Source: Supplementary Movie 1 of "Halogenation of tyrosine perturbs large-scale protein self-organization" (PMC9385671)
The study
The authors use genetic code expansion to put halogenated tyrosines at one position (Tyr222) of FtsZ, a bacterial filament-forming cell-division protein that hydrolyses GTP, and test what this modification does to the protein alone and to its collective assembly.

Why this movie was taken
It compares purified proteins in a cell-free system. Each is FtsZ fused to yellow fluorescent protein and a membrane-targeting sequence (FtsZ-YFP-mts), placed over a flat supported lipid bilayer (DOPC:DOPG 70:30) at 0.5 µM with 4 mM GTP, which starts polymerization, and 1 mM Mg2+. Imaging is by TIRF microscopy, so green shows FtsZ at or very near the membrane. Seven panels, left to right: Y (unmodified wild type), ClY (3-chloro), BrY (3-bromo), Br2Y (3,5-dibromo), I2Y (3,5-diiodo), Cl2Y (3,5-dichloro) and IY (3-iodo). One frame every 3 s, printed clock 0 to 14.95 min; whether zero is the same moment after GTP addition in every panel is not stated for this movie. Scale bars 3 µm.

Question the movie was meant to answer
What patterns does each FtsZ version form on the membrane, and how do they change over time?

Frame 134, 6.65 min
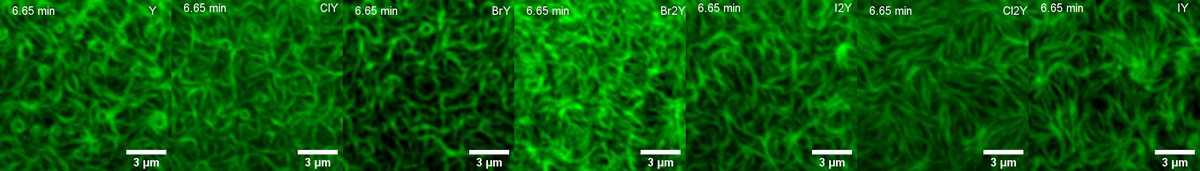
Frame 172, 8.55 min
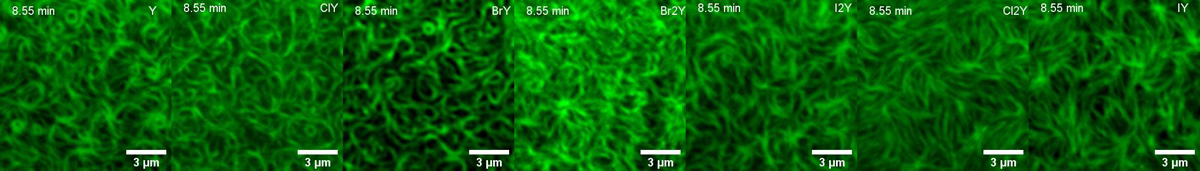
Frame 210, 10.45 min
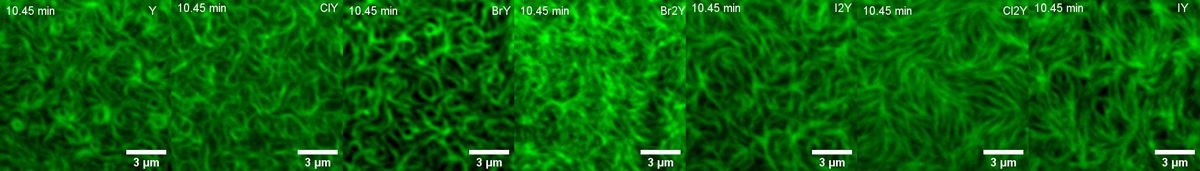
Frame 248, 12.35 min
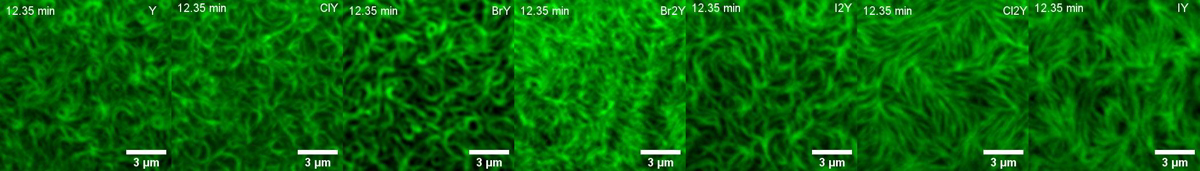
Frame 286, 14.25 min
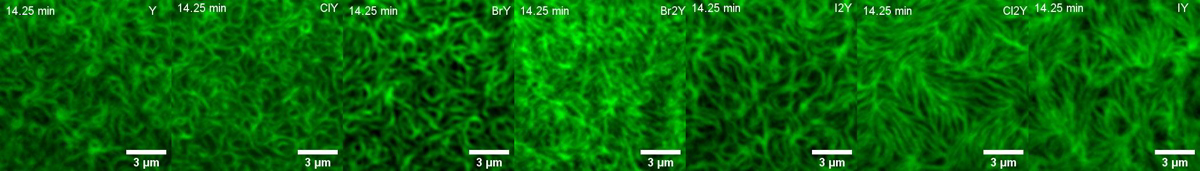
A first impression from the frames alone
IY behaves like Cl2Y, so halogen number alone does not set the architecture. Seen: IY begins nearly empty like BrY, but then builds long, gently bent, splayed bundles resembling Cl2Y's sheaves, while ClY and BrY keep tightly curved strands and loops. My earlier orientation measurement put IY's persistence near that of Cl2Y and I2Y and well above ClY and wild type. Inference: one bulky iodine may straighten filaments or strengthen lateral contacts as much as two chlorines. Because dichlorotyrosine is much more acidic than iodotyrosine (established chemistry), similar patterns would favour bulk or contact geometry over phenol charge alone.

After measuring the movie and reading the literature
Iodo- and dichloro-FtsZ both lose rings, already published
In the one field filmed for each protein, FtsZ with one iodine on tyrosine 222 forms straighter, splayed bundles broadly like the two-chlorine version but only about half as ordered, and the authors already report, measure and explain this likeness.

Limits first. The movie has one field per protein, no calibrated density and no stated start time. My ring counter failed, so the absence of rings in IY comes from the paper. No cause is tested by this movie.

FtsZ filaments on a membrane curl into small treadmilling rings or, when straighter or denser, pack side by side. The first reader saw that FtsZ with a single iodine at Tyr222 (IY) builds splayed bundles like the dichloro form (Cl2Y), unlike chloro (ClY) and bromo (BrY), and argued that halogen number or acidity alone cannot decide the pattern.

The contrast with ClY and BrY is there. IY and BrY both start black. Later, all three thirds of the IY field are less curved than any third of BrY or ClY, and this survives equal blurring and matched displayed brightness; synthetic rings and straight rods separate widely by the same measure. Orientation correlation at 10 px is 0.17 in IY, 0.08 in BrY and 0.06 in ClY, though the lowest IY quadrant meets the highest BrY one.

The likeness to Cl2Y is only partial. IY curvature is near Cl2Y (0.043 against 0.039 per pixel), but Cl2Y order is 0.28, and IY overlaps I2Y. Pattern persistence after drift correction is 0.72 in IY, 0.69 in I2Y and 0.52 in Cl2Y. Movie 2 adds no replicate: it lacks IY, and its 100% Cl2Y panel is the same recording. The published IY image does show splayed bundles.

The idea is not new. The paper reports no rings for exactly these two proteins, lower curvature and slower recovery, notes pKa 8.3 against 6.5, and proposes that similar volume and hydrophobicity explain the shared behaviour. That is the reader's inference. Earlier work from the group found that a bulky photocage at the same residue gives ring-less bundles.

The bulk part is incomplete. Br2Y and I2Y are larger yet form rings, and I2Y hydrolyses GTP most slowly, so neither size, acidity nor hydrolysis alone ranks the patterns. The authors told referees that no single factor correlates with GTPase rate. Surface density remains the main rival, because unmodified FtsZ becomes nematic at high coverage; brightness matching speaks against it but cannot exclude it.

Conclusion: a real difference from ClY and BrY in the fields shown, overstated as equality with Cl2Y, and already reported and interpreted in the source paper. Interest is low.

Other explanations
1. Surface density. FOR: the same type of construct becomes nematic at high coverage and forms rings only in a window (PMC5979038). AGAINST: at matched displayed brightness IY remains straighter and more ordered than BrY and ClY, and Br2Y is brightest but little ordered. Display scaling across panels is unknown, so not excluded. 0.2 as main cause.

2. Lower GTP hydrolysis alone. FOR: IY, Cl2Y and I2Y are low. AGAINST: BrY is nearly as low and I2Y lowest, and both form rings; Y222W loses 70% of activity and keeps rings. 0.05.

3. Blur or one-field sampling. FOR: IY is the softest panel; its lowest quadrant overlaps BrY. AGAINST: with equal blur IY stays below BrY in curvature and above it in order, and Fig. 2b shows splayed IY. 0.05 for the whole IY against BrY/ClY difference; not excluded for IY against Cl2Y or I2Y.

4. Phenol charge alone. AGAINST: ClY and BrY share the IY pKa without its pattern, and Br2Y and I2Y share that of Cl2Y. Free-amino-acid pKa may not hold in the protein. 0.05.

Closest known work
Nearest: PMC9385671 (opened, the source): same proteins, same IY with Cl2Y grouping, same pKa against volume argument. Left as new: only my one-field numbers on range of order and image persistence.

PMC7986231 (opened in passages): same group; a bulky photocage at Tyr222 gives a mesh of thick bundles without rings; Y222W keeps rings with 70% less GTPase; side-chain volume is stressed for activity. Differs: photocage, not halogens.

PMC5979038 (opened in passages): same type of construct; rings in a range of surface density, nematic filaments above it. Differs: unmodified Tyr222, Mg2+ and GTP varied.

PMC6566678 (not opened, search listing only): tightly attached FtsZ grows straight and forms a lattice. Differs: covalent attachment.

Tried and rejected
Ring counting by annulus template: at the strict threshold it beat phase-randomised surrogates only in Y (5.4 against 2.2) and failed in ClY, BrY, Br2Y and I2Y, where rings are reported, so its low IY count is not used. Tangent against normal orientation correlation: same broad ranking. Uncorrected frame correlation made Cl2Y look fast (0.17 at 192 s); mostly drift, 0.52 after shift correction. Movie 2 as a Cl2Y replicate: same recording. My first draft said IY curvature equals Cl2Y; the sub-field test narrowed this to near. Four literature searches found no closer paper than the source.

